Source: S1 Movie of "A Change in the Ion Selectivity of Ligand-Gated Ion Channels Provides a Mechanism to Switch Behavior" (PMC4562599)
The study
The authors work on LGC-55, a tyramine-gated chloride channel of the nematode Caenorhabditis elegans, present in neck muscles, some head motor neurons and the AVB premotor interneurons. They engineer versions of the channel with altered ion selectivity, put them back into worms, and compare the behaviour of these worms with that of worms carrying the normal channel.

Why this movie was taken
It is the wild-type reference for the assays with externally supplied tyramine. One wild-type animal (the strain listed is Bristol N2; the assays used young adults) is on an agar plate containing 30 mM tyramine. Recording began immediately after it was placed on the plate. Single panel, greyscale, with no fluorescent marker. Shot at 15 frames per second and sped up five times; many frames in the file appear to be duplicates, so the exact real time per frame is unsure. No clock or scale bar is seen in the first and last frames. The background differs between these frames, so the field may have been shifted to follow the animal.

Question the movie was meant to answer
How do the locomotion and the head and neck posture of a wild-type worm behave over time on exogenous tyramine?

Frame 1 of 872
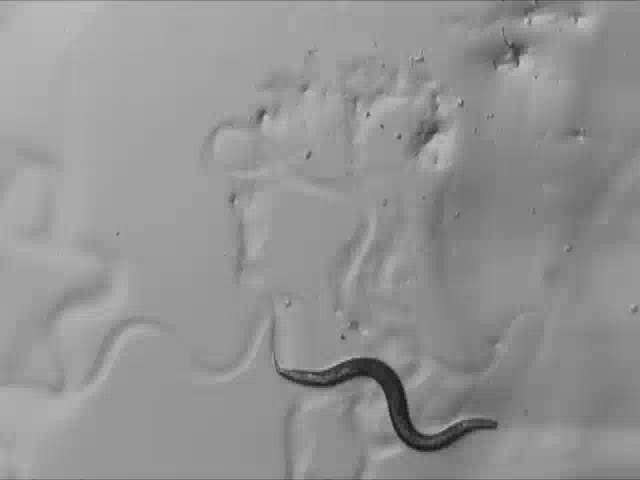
A single adult *C. elegans* lies on agar, moving by a body wall of dorsal and ventral muscles that contract in alternation against a pressurised cuticle. B-type motor neurons drive forward waves and A-type motor neurons drive backward ones. Premotor interneurons choose between them, with AVB favouring forward and AVA backward, while separate head motor neurons swing the head and neck as the animal explores. In earlier work, touch made the RIM neurons release tyramine, which opens LGC-55. Chloride entering the neck muscles and AVB hyperpolarises them, so the head stops swinging and forward drive falls as the worm backs away. Here tyramine comes from the plate, so it can reach every receptor at once, without the timing of natural release, and other tyramine receptors may contribute too. The drug must first cross the cuticle or be swallowed, so its effect should build up gradually.

At this first moment the motor system still holds a normal posture: alternating dorsal and ventral bends form a smooth S from the whip-like tail to the blunt head, and the neck curves gently, neither limp nor overextended. Muscle tone and bend patterning therefore look intact, but one still frame cannot show direction, speed or head swinging. The grooves in the agar record crawling, possibly by this worm.

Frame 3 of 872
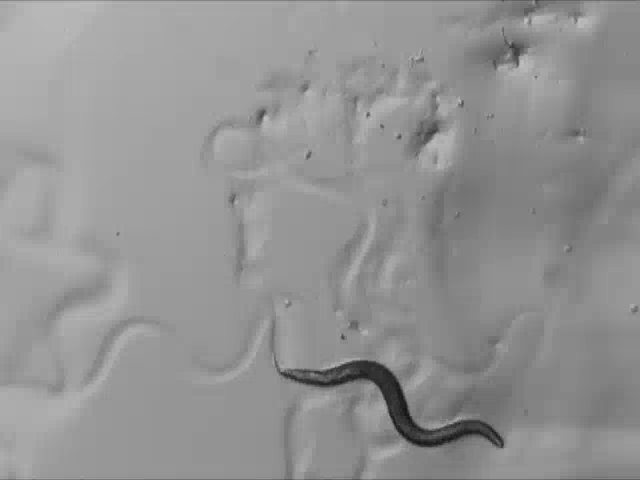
The head and neck motor circuit is still working, and it has just started a new bend. The muscles along one side of the neck have shortened while the opposite side has lengthened, so a head that pointed nearly straight ahead now curves clearly to one side. Head motor neurons such as SMD and RMD are known to drive such bends, although this view cannot show which ones fired or whether the bend is dorsal or ventral.

Behind the neck, the body bends hold almost the same places on the agar while the tail base edges slightly headward. This fits the start of slow forward crawling, in which the head sets a curve and the body follows, but the advance is small and the head swing is the clearer change. Neck muscles that can still contract this strongly are not yet silenced by LGC-55, probably because little tyramine has got inside so soon after transfer.

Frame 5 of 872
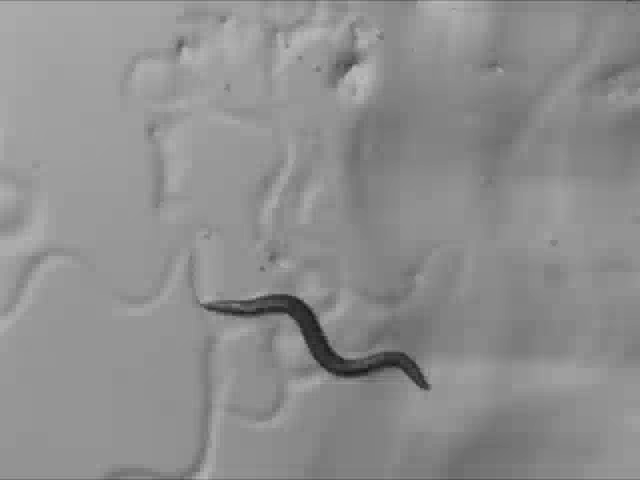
The worm is crawling slowly forward, which settles what the last pair of frames only suggested. The field was shifted, so motion has to be judged against marks in the agar. By those marks, the head tip and the tail base both advance, by only a few percent of body length, while the main body bends stay almost fixed on the agar. The body is therefore sliding through its own bends, and each bend passes tailward along the animal.

The muscles keeping the neck bent are still active, and the head extends further beyond that bend on the same side, with no swing back yet. Behind it, dorsal and ventral muscles are presumably relaying the curve through B-type motor neurons, helped by stretch feedback between neighbouring segments known from other work. AVB and the neck muscles are evidently not yet shut down by LGC-55. The small advance cannot be read as drug-induced slowing, because the real time between frames is uncertain.

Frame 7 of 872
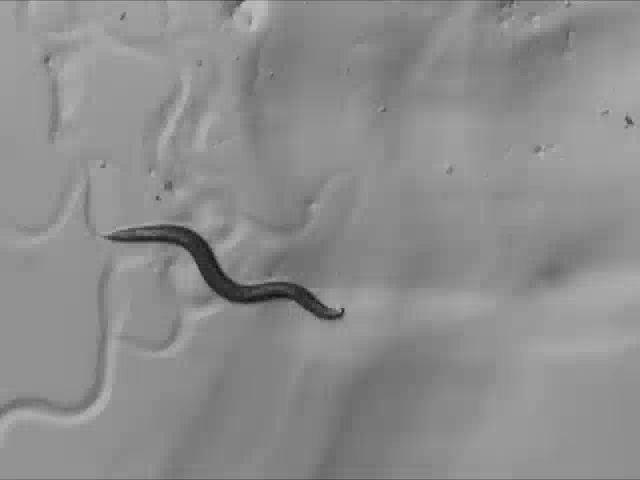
The head circuit has now reversed its bend. The muscles on the side that was stretched two frames ago have shortened, and the nose curls sharply back that way, while the older neck curve persists just behind it. Two opposite bends therefore exist side by side at the front, as expected when a new half-wave begins at the head before the last one has moved down the body. In other work, SMD and RMD head motor neurons inhibit or alternate with their partners to produce such switches; the tight curl confined to the nose may be an RMD-type foraging flexion.

Measured against marks in the agar, head and tail both advance again while the mid-body bends stay in place, so forward crawling continues and AVB drive is presumably intact. Having bent to both sides in turn, the head has clearly not lost its swinging, so any tyramine that has entered is not yet enough to silence the neck through LGC-55.

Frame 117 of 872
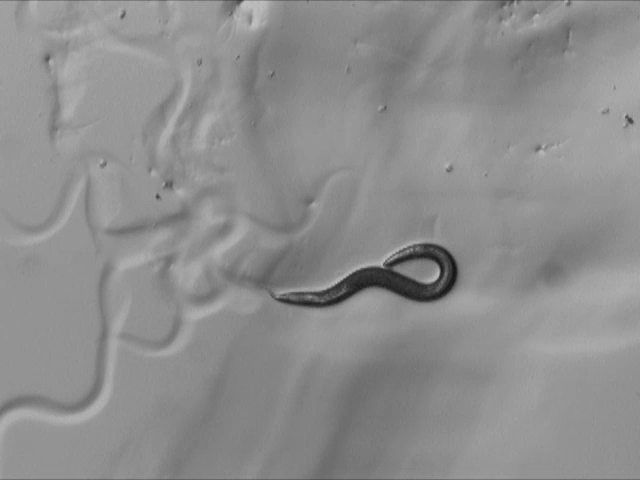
The worm has stopped its forward run and switched to deep turning, so its motor circuit is reorienting the animal rather than carrying it forward. It first crawled about two-thirds of a body length ahead while the head swung widely to alternate sides, so neck muscles on both sides were still being driven. It then bent its front end sharply to one side until the head lay against its own body, an omega-like posture. It backed up briefly with the head still hooked, came forward again and refolded, and now holds nearly in place with the nose touching the mid-body.

The brief backing suggests that AVA-driven reversal transiently overtook AVB drive. Omega bends are usually ventral and involve SMD and RIV neurons. In other work, tyramine also deepens them through SER-2, which reduces GABA release from VD neurons onto ventral muscle [PMC3614513]. Drug entry could therefore be contributing, but spontaneous reorientation or aversion to the plate would look similar. The strong, tight hook means the head and neck muscles can still contract, so LGC-55 has not fully silenced them, although the bends now favour one side.

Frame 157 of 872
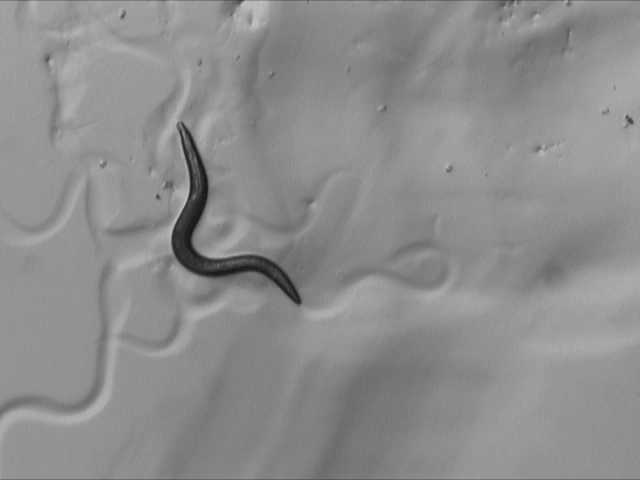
The worm has changed from folding in place to a sustained reversal, so backward drive now controls the body. The whip-tipped tail leads for about four-fifths of a body length, pulling the head out of its hook and back along the groove the body had made. The direction of the body waves has flipped: during the forward run bends passed from head to tail, and now they start at the tail and pass headward, as expected when AVA drives A-type motor neurons. The fold at frame 117 was therefore not a completed omega turn, because the animal backed out of it.

Once unhooked, the trailing head stays on the path already taken by the body, without the wide side swings it made while crawling forward. This is consistent with relaxed neck muscles, although small swings of the nose may be missed. LGC-55 inhibition of AVB and neck by entering tyramine could explain both features, but so could natural RIM release during an ordinary escape from the plate. The body muscles still bend strongly, so there is no paralysis yet.

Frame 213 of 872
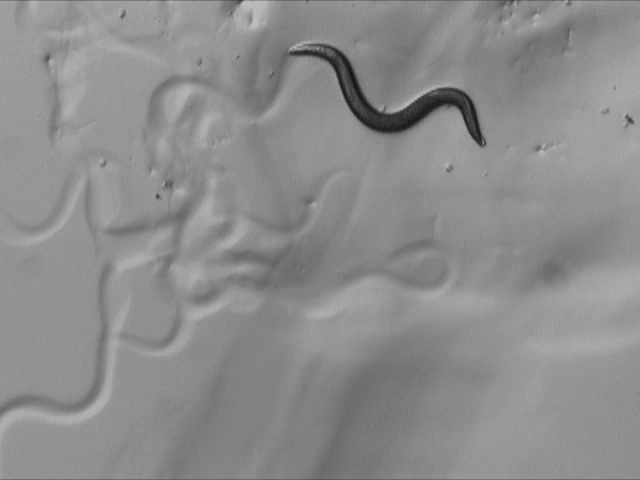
The backward motor program has been sustained rather than ending in a turn, carrying the worm another one and a half to two body lengths. This is a reversal throughout: the tail, which can be followed without a break from the whip-tipped end of the forward run, leads all the way. Body bends stay nearly fixed on the agar while the body slides through them, so each wave starts at the tail and passes toward the head, as AVA and A-type motor neurons would drive it.

Reversals in other work are usually shorter and often end in an omega turn. A run this long is what steady tyramine action on LGC-55 in AVB would probably produce; in earlier work exogenous tyramine likewise first induced backward locomotion and stopped head movements in wild-type worms [PMC3614513]. Aversion to the plate remains possible. The trailing head follows the groove of the body without side swings, as a neck relaxed by LGC-55 would. The leading tail curves strongly and changes heading, while bends stay deep, so paralysis has not begun.

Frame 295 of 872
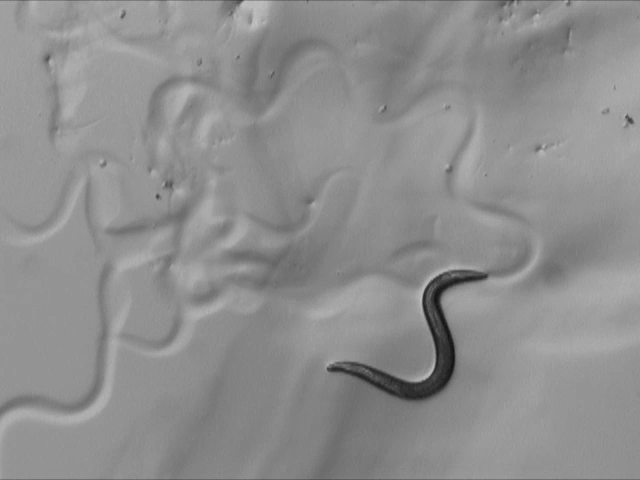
The worm keeps reversing, adding rather more than one and a half body lengths without pausing or switching direction. The tail still leads, and its fine whip shows when the tip hooks and drags beside it. Each new bend appears at the tail and stays nearly fixed on the agar as the body slides through it, as backward waves driven by AVA and A-type motor neurons would do. The leading tail sometimes hooks deeply, and the path curves through a large change of heading without an omega turn.

The trailing head leaves a single smooth groove, keeping almost exactly to the path the body has just taken. Its bends are those of the body wave arriving from behind, with no foraging swings added, so the neck is being drawn passively along. This is consistent with sustained LGC-55 inhibition of neck muscle and AVB by tyramine, although the movie cannot show which receptor acts. Body-wall muscles still contract deeply and pass waves along, so paralysis is not yet evident.

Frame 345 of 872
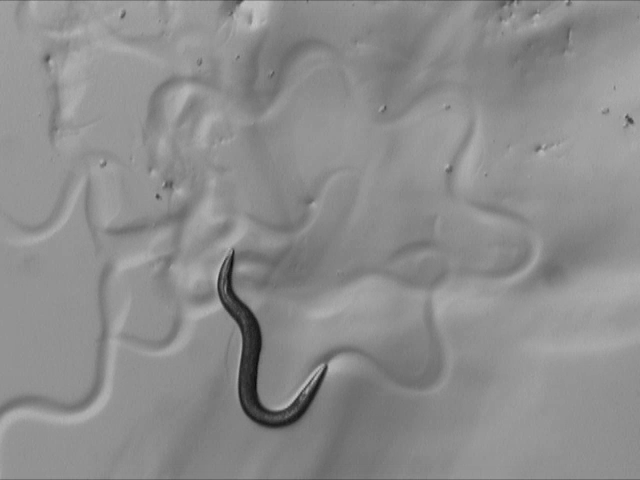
The worm is still reversing and has covered about one further body length with no switch or omega turn. The leading tail makes a new bend that carries the path through a wide turn, and each bend stays nearly fixed on the agar as the body slides through it toward the head. Progress slows midway, while the tail curls, then recovers, so backward drive weakened only briefly.

During the slow phase the thin tail whip folds back sharply and drags beside the body, leaving a faint arc next to the path. It is too fine to be a nose, so this is the flexible tail tip trailing over the agar and not foraging. The trailing head again follows one smooth groove without visible sweeps, which supports neck relaxation by LGC-55 alongside the prolonged reversal. Body-wall contractions remain strong, so tyramine has not yet brought general paralysis.

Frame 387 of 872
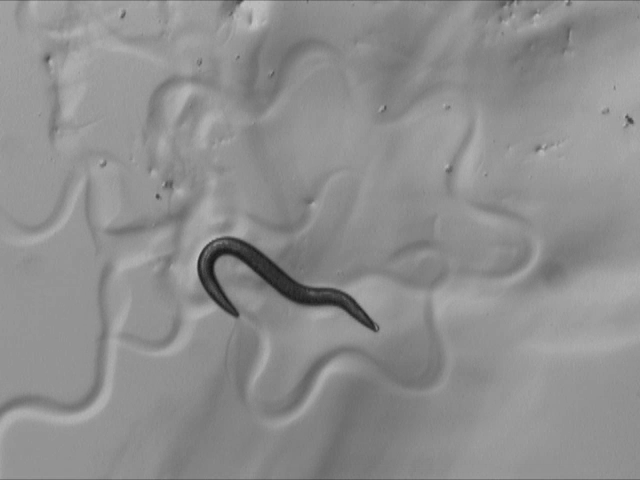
The worm continues to reverse, and the body-wall muscles behind its leading tail have made the deepest bend of this run, turning it from its old heading into a hairpin without a stop or change of direction. The tail curls, then straightens and begins an opposite, shallower bend. The hairpin stays nearly fixed on the agar while about three-quarters of a body length slides through it, so the contraction passes from tail toward head. In other work, GABAergic D-type motor neurons relax muscle opposite a contraction, and tyramine acting through SER-2 can reduce that input ventrally [PMC3614513]. This may be exaggerating the bend, but its side is unknown.

The fine, pale tail tip projects in front, while the blunter head rounds the hairpin along the groove of the body with no side-to-side sweeps of its own. This fits continued neck silencing and suppressed AVB drive through LGC-55. Wave propagation remains even, so paralysis is still absent.

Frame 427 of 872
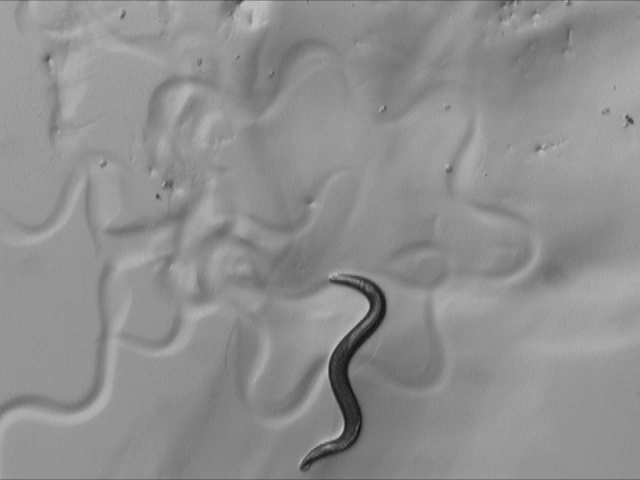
The worm is still reversing, and the backward motor program has carried it about another three-quarters of a body length. The hairpin ends because the neck and head slide out around it, while the tail half makes a new deep bend to the opposite side. That bend holds its place on the agar and passes toward the head along the body, then gives way to a shallower S. Progress slackens as the tail tip sweeps inward, then recovers, so wave propagation falters only briefly.

The leading tail tip, with its thin whip, leaves a faint arc beside the body path. The trailing head stays close to the groove; it departs a little only as it comes off the tight hairpin and straightens, with no repeated swings. This still fits neck relaxation and suppressed AVB drive through LGC-55. Muscle contraction is strong in the body, so there is no paralysis.

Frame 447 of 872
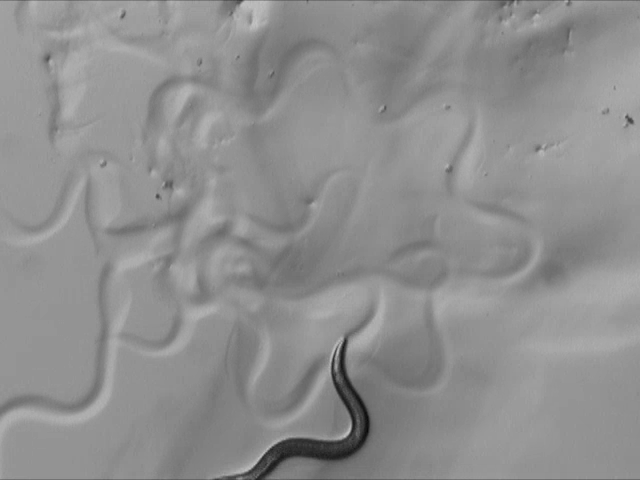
The worm keeps reversing, covering about two-fifths of a body length at an even pace, so the faltering seen before frame 427 has passed. The body-wall muscles just behind the leading tail swing it outward into a shallow new bend, and the tail then leaves the field. The two older mid-body bends hold nearly fixed on the agar while the body slides through them, so contraction is still passing smoothly toward the head.

The trailing head rounds the last bend and follows the groove of the body, leaving a single clean track. Its changing angle is explained by that path and needs no active swing. The neck muscles are adding little movement of their own, as LGC-55 chloride currents would predict, with AVB suppression favouring the long reversal. General paralysis has not set in.

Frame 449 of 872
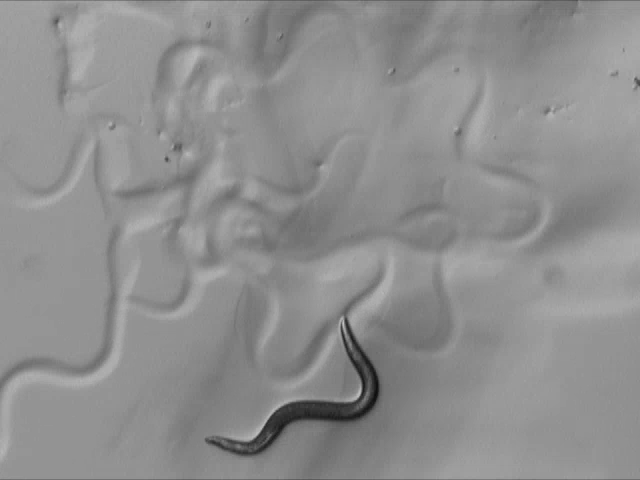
The worm keeps reversing, with no switch or pause. Judged against marks in the agar, because the field was shifted, the trailing head is drawn along its groove by only several percent of a body length, while the mid-body bend stays nearly fixed. Body-wall muscles are therefore still passing contraction toward the head, and so small a step over such a short interval cannot be read as drug-induced slowing.

The leading tail is visible again and curves gently into the next, shallow bend, so waves are still starting there, as A-type motor neurons would drive them. The head, by contrast, lies straight along the path and makes no bend of its own. That passive course fits a neck relaxed through LGC-55 while the body muscles, which clearly are not paralysed, go on crawling backward.

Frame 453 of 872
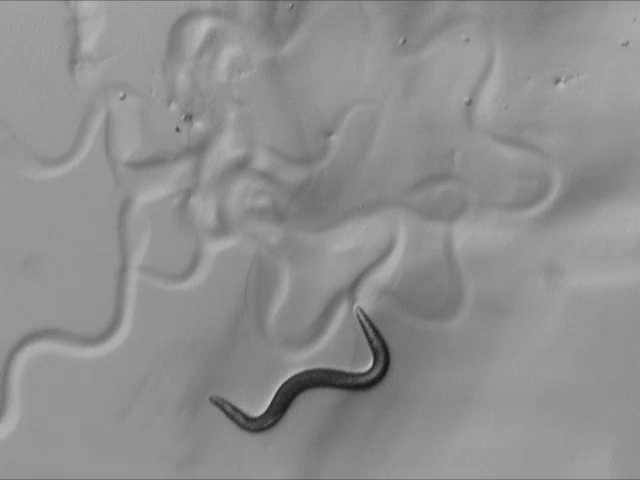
The worm is still reversing, and the muscles near its tail have turned the shallow bend it was starting into a deep one. Measured against marks in the agar, the tail tip swings toward the inside of the curve while the bend behind it pushes slightly outward, so one side is shortening locally. The older mid-body bend stays nearly fixed as the head slips about 8% of a body length along the groove, so contraction still passes toward the head.

The new bend is formed actively at the tail, where backward waves driven by A-type motor neurons are expected to begin. The trailing head adds no visible swing of its own, and its neck is probably relaxed. Strong bending at one end with a passive head at the other fits tyramine acting first on the neck and on AVB through LGC-55, while body-wall muscle remains unparalysed.

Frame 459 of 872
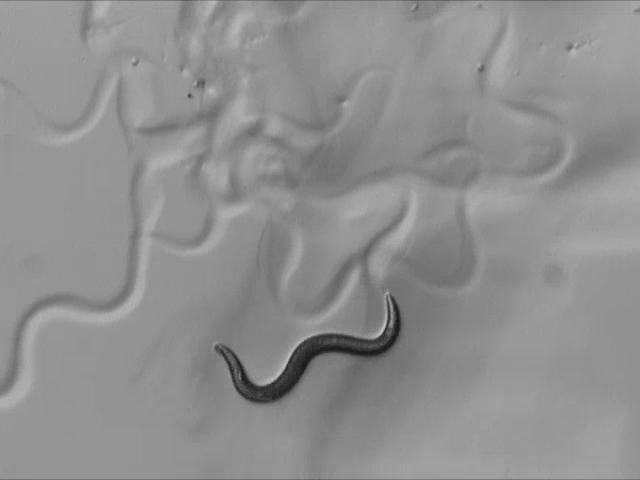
The worm keeps reversing, and its body-wall muscles are now completing the tail bend they began earlier. Measured against agar marks, because the field was shifted, both tips move by roughly 7–8% of a body length, while the two older bends stay nearly fixed. Contraction is therefore still being handed smoothly from the tail toward the head. The newest bend deepens as the tail swings further to its inner side, and the extreme tail tip now angles slightly back the other way, perhaps the first sign of the opposite half-wave.

The trailing head stays on the path the body had already laid down, adding no swing of its own. A neck relaxed by LGC-55, together with suppressed AVB drive, would explain this. There is still no sign of body-wall paralysis.

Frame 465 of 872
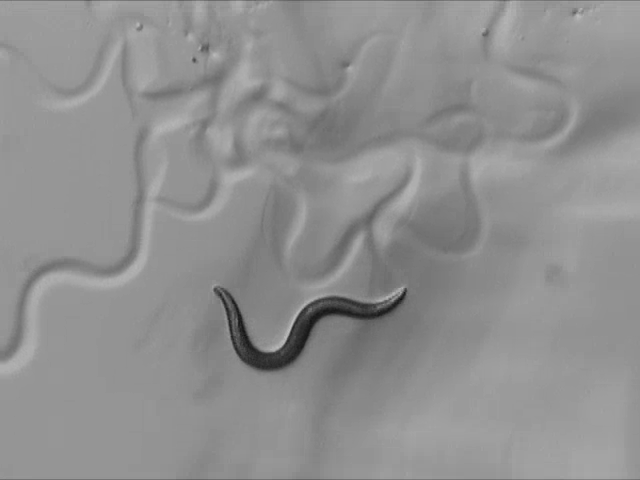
The worm holds the same reversal, and the muscles behind its leading tail finish the bend they were building instead of starting the next one. Measured against agar marks, the tail tip pushes ahead by about 8% of a body length, nearly along its own axis, leaving a deeper, U-shaped bend behind it. The slight backward angle at the tip at frame 459 has not grown into a clear opposite half-wave.

The two older bends stay put as the head slides roughly a tenth of a body length around the rearmost one, which opens as it leaves. The head simply retraces the path of the body, as a head with LGC-55-relaxed neck muscle would do during reversal. Forward drive through AVB shows no sign of returning, while body-wall waves still propagate evenly, without paralysis.

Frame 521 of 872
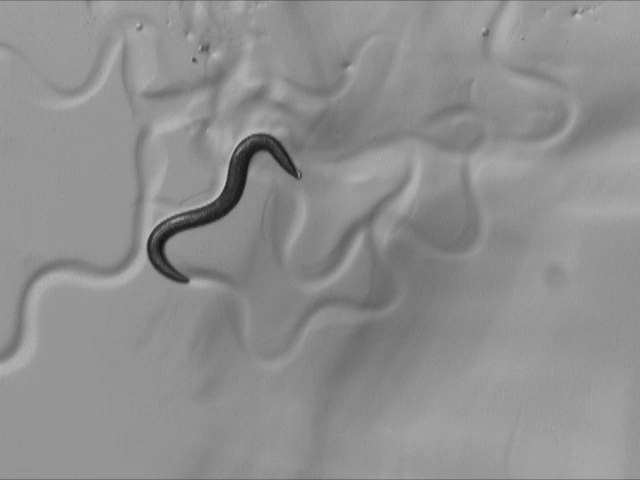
The worm sustains its reversal for about one further body length, and its body-wall muscles set up bends on alternating sides at the leading tail. The tail straightens, curls into a deep bend, forms a shallower opposite bend, then folds sharply again, reorienting the worm without an omega turn or switch of direction. The main U-shaped bend slips only slightly on the agar while the body slides through it, so the wave still starts at the tail. Progress slackens midway and then recovers, too briefly to call drug-induced slowing.

The trailing head retraces the groove almost exactly, with no sweeps of its own. That fits neck muscle and AVB held down by LGC-55, with reversal unusually prolonged by continuous tyramine, although no receptor can be identified from the movement alone. The regular tail bends show that A-type drive and body-wall muscle are still working, so there is no body-wall paralysis.

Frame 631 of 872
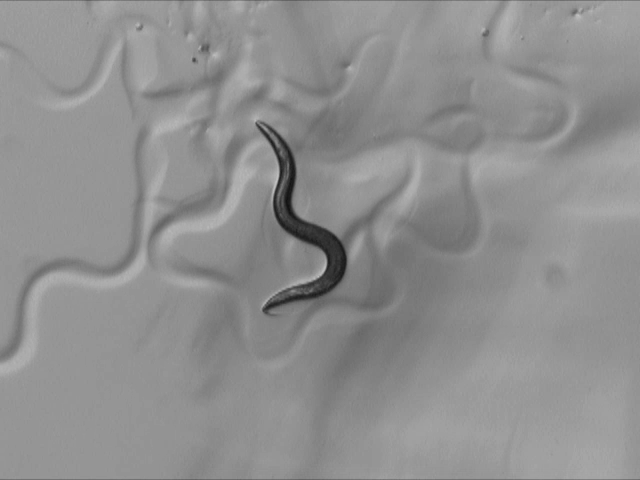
The worm is still reversing, but its travel is now intermittent and clearly slower: it covers about three-quarters of a body length over twice as many frames as the previous stretch. More than half of that comes first, as it slides through its hairpin; near frame 553 backward movement then falls abruptly almost to zero. During this near-stall the muscles at the tail still build a new bend. The worm then pulls ahead around frames 600–615 and slows again. Tyramine lowering locomotor drive could explain this, perhaps as the first step toward immobilisation, but one pause and recovery cannot prove it. The deep bends show that body-wall muscle still contracts.

The head follows the groove until about frame 610, then straightens gradually and its tip moves outside the old bend. There is no repeated swinging, so this looks more like a relaxed neck springing straight as the pull on it weakens than a return of head oscillation, though a single weak contraction is possible. The tail whip lies bent behind the leading tip, confirming that this is still backward travel with AVB probably suppressed.

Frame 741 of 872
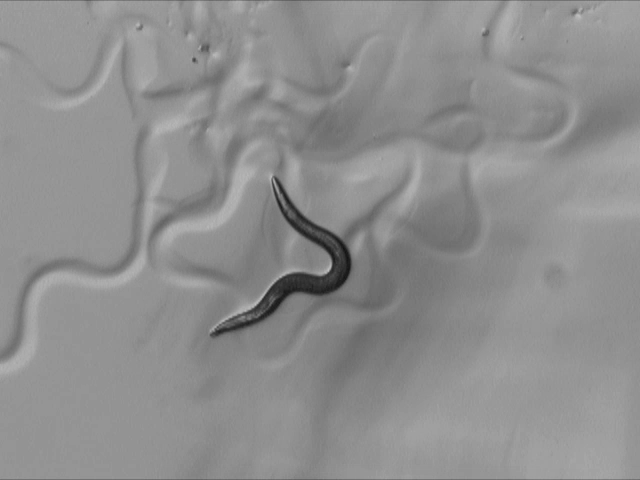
The worm is now losing locomotion: it slides backward only about a quarter of a body length, against three-quarters over the previous, equally long stretch. It creeps on at first, and over the last thirty frames moves only about 2% of a body length. This is the clearest slowing so far and strengthens the earlier suspicion of immobilisation, although a pause is not excluded. In earlier work exogenous tyramine immobilises wild-type worms, with LGC-55 needed for loss of head movement and SER-2 for lasting loss of body movement [PMC3614513]; which of these acts here cannot be seen.

The main bend stays fixed and deep, while muscles behind the leading tail deepen an opposite bend even as travel fades. Contraction therefore persists, but waves are hardly being propagated. The trailing head goes on straightening and is dragged slightly off its old path, then follows the body, without rhythmic swings. This fits neck relaxation through LGC-55, with the head quiet before the body stops.

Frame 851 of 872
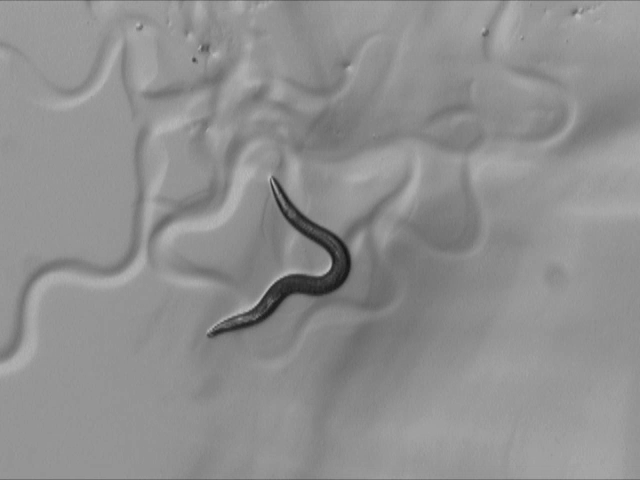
The worm is now practically immobilised, the outcome the slowing at frame 741 pointed to. Its body-wall muscles pass no wave and start no bend. The deep mid-body bend stays in place, and the tail tip creeps by about 1% of a body length at most, against about a quarter over the previous, equally long stretch.

The head makes no swing and lies nearly straight, as expected if LGC-55 chloride currents keep the neck muscles relaxed. Loss of body waves could reflect AVB inhibition through LGC-55 together with SER-2 effects, as reported in earlier work [PMC3614513]; neither can be separated here.

The fixed bend no longer proves active contraction, because surface tension and the groove can hold a quiet body in its last shape. A long pause remains possible, but drug-induced immobilisation now fits better.

